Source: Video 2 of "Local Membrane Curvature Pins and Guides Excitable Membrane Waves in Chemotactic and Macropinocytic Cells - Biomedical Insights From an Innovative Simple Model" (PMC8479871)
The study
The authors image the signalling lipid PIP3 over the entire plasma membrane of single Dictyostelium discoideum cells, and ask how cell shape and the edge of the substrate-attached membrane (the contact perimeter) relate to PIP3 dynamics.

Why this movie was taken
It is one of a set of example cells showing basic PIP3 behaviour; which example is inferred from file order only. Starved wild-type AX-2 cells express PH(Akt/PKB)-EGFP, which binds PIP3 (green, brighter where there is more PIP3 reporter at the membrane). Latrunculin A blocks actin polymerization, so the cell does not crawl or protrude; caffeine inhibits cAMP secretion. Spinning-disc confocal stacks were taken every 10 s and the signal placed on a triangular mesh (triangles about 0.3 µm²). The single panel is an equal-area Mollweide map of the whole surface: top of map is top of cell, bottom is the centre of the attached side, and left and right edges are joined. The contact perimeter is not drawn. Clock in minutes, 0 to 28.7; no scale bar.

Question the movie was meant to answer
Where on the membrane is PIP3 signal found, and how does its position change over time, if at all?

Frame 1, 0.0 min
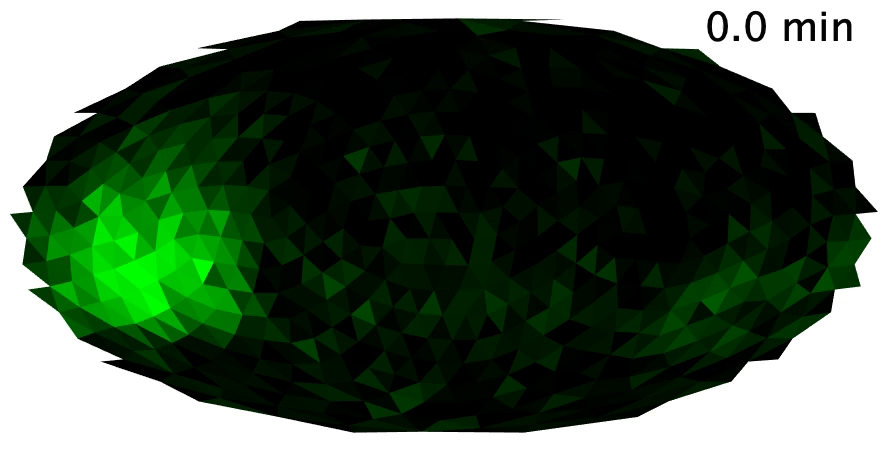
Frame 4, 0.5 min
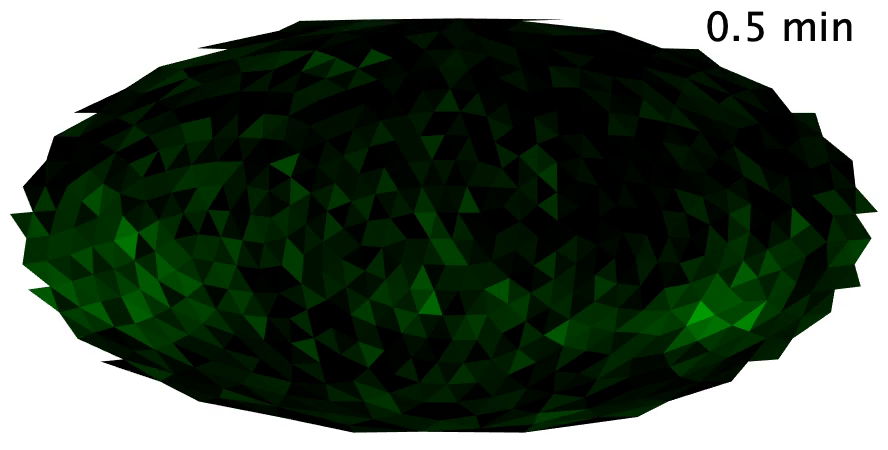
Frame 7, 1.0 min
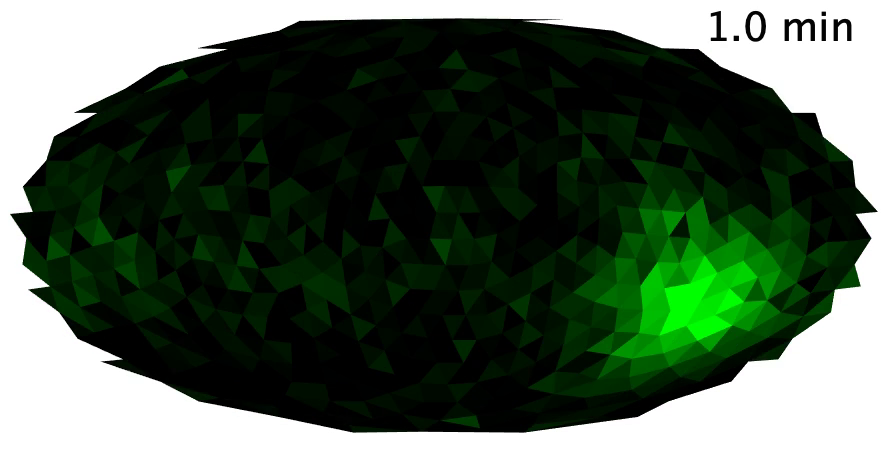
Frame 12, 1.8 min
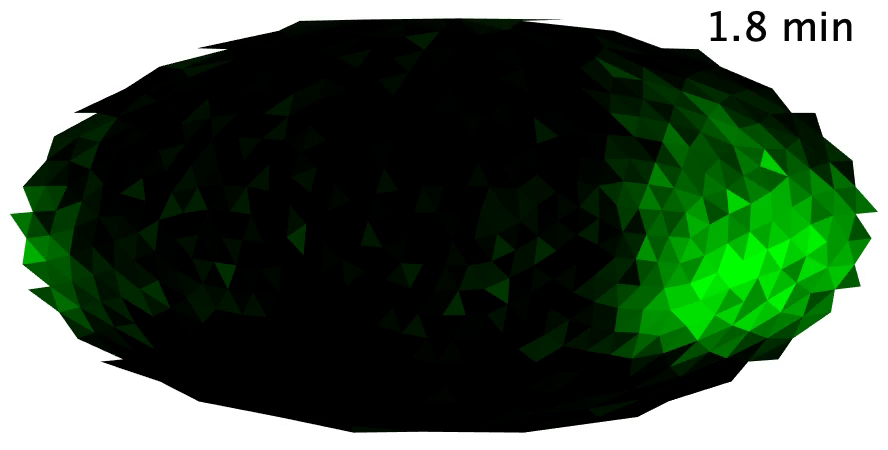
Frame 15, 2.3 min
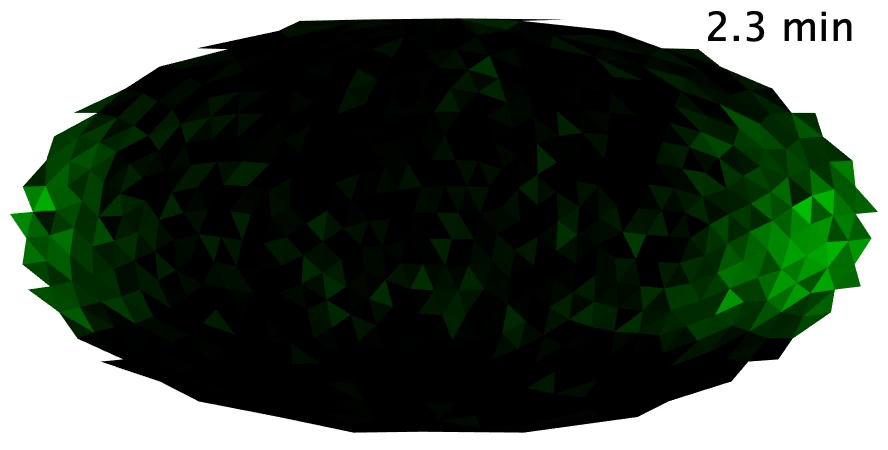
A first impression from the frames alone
Each new PIP3 domain ignites far around the cell from its predecessor, as if the membrane remembers where it last fired. Seen: judged by eye on the map, all ten successive ignitions lie about a fifth of the circumference or more from where the previous domain ended, and several are nearly opposite (second to third, sixth to seventh, tenth to eleventh). No strong bridge joins them. Independent random siting should give some near repeats. Established: excitable membranes leave a refractory zone behind. Inference: the exclusion zone looks wider than a single domain, so long-range inhibition or depletion of a shared activator may add to local refractoriness. The background does not predict this spacing, and the notes describe individual handovers but not the run as a whole.

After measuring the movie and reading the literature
New PIP3 spots avoid where the last faded
In one paralysed amoeba, nine of ten new patches of a signalling lipid lit up at least 90 degrees around the cell from where the previous patch faded, more often than chance would give but not clearly more than if recently used membrane simply needs a few minutes to recover.

The part of this finding that would be new, a membrane memory reaching beyond local recovery, is not established: it fails significance once a few minutes of recovery are allowed, and it could not be tested in a second cell. What is real is the simpler pattern.

The cell cannot crawl, yet PIP3 patches keep igniting, mostly just above its attached side, and fading after about a minute. Segmenting on the sphere gives eleven patches. In 9 of 10 transitions the next patch starts at least 90 degrees from where the last one faded; the mean is 122 and the smallest 66. Shuffled sites average 88 degrees and random longitudes 90; the observed mean is reached in 0.3% and 0.8% of draws. The cell does not rotate in the map and no frames repeat. The pattern was noticed before it was tested, and a jump in the last patch (frames 164-169) could be an eleventh, nearer ignition.

Is this a memory? In the limited sense of recent use, probably. None of ten ignitions fell on membrane active in the previous three minutes, where 2.9 were expected (P=0.025); for two minutes the same test gives P=0.069. Does exclusion reach farther? If sites are limited to membrane quiet for two, three or four minutes, the remaining far-side bias has p=0.057, 0.108 and 0.091; only at one minute is it clear, p=0.009. A review gives about 60 seconds for this pathway, and the wave cell of Video 1 re-fires after roughly 1.2-1.8 minutes, so a wider zone stays possible. The recovery time of this cell, read from its own sparse events, is the weak link. Strict cell-wide inhibition is excluded by two bright patches coexisting about 140 degrees apart (frames 84-86). Waiting time does not predict angle.

Videos 1 and 3 show continuous waves and cannot test the rule.

The source paper plots what matches this run in the lower kymograph of Figure 2A and calls positions 'seemingly random'. Figures 1-6 contain no measure of successive sites; Figure 7, a scheme, was not opened. Refractoriness is standard for this network, and a pseudopod model already pairs a refractory predecessor site with global inhibition in crawling cells. The 2019 paper on the same cells was unavailable.

Verdict: seen, a departure from random siting in one cell; untested, its cause. Ordinary local refractoriness is the likeliest reading. Many spot-type cells and an independent recovery time would settle it.

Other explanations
1. An inhibitory or depleted zone wider than the used membrane (0.18). For: observed mean exceeds the local-recovery expectation in all versions run, 7-9 of 10 angles above the median of free sites; significant at 1 min exclusion. Against: not significant at 2-4 min, no gap-angle relation, coexisting domains in frames 84-86, which exclude strict whole-cell inhibition but not a medium-range zone. Instant cell-wide depletion alone gives no far-side preference (inference).
2. Chance in ten transitions chosen after looking (0.14). For: one cell, post hoc, and one possible extra near ignition at frames 164-169. Against: p=0.003-0.013 across nulls and thresholds.
3. Fixed hot spots visited in order (0.03). For: births 1, 4, 5, 10 lie at -105 to -135 deg; lag-3 return nominally low. Against: no longitudinal clustering (Rayleigh p=0.22-0.77), no match to static brightness (mean percentile 0.52), and shuffles keeping the same sites give p=0.005.
4. Drift, duplicated frames or map distortion: very unlikely; angles were measured on the sphere, with an approximate unwrapping from the video image.

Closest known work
Nearest on the phenomenon: PMC8479871 (source, opened): plots the run and calls positions seemingly random. What is left as new is only the count and test in this one cell.
Nearest on mechanism: PMC10933043 (opened, keyword passages): Ras/PIP3 excitable system, transient domains at 'random locations', refractory period about 60 s; no successive-site angles in those passages.
PMC11079865 (opened, keyword passages): whole-surface PIP3 wave model, spots in small cells, inhibitory wave tail governs secondary waves; no spot-order statistics there.
PMC6432713 (opened, keyword passages): Ras excitability drives PIP3 waves, refractory behaviour; no siting rule.
PMC3310873 (opened, keyword passages): pseudopod model with refractory predecessor site, global inhibition and later return; crawling cells with actin.
PMC7877599 (opened, keyword passages): pseudopod position memory; cites loss of alternating Ras patches in latrunculin.
PMC7465517 (opened, keyword passages): when one Ras patch disappears a new one starts, patches evenly spread; actin present.
PMC3199247 (opened, keyword passages): nothing on siting. PMC2668753: search abstract only.
Hörning and Shibata 2019 (same cells), Nishikawa 2014 and Arai 2010 were not available to open and may hold such statistics.

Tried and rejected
Cell rotation (no shift); duplicated frames (none); threshold choice (25/35/45 agree); hot spots from static brightness (no match); memory fading with waiting time (no gap-angle correlation); lags 2 and 4 (null); lag-3 return (one-sided p=0.013, one of several tests, not trusted); far-side bias beyond 2-4 min of local recovery (not significant); repeat in Videos 1 and 3 (no separate ignitions); a second spot cell in Fig 3C (not countable).

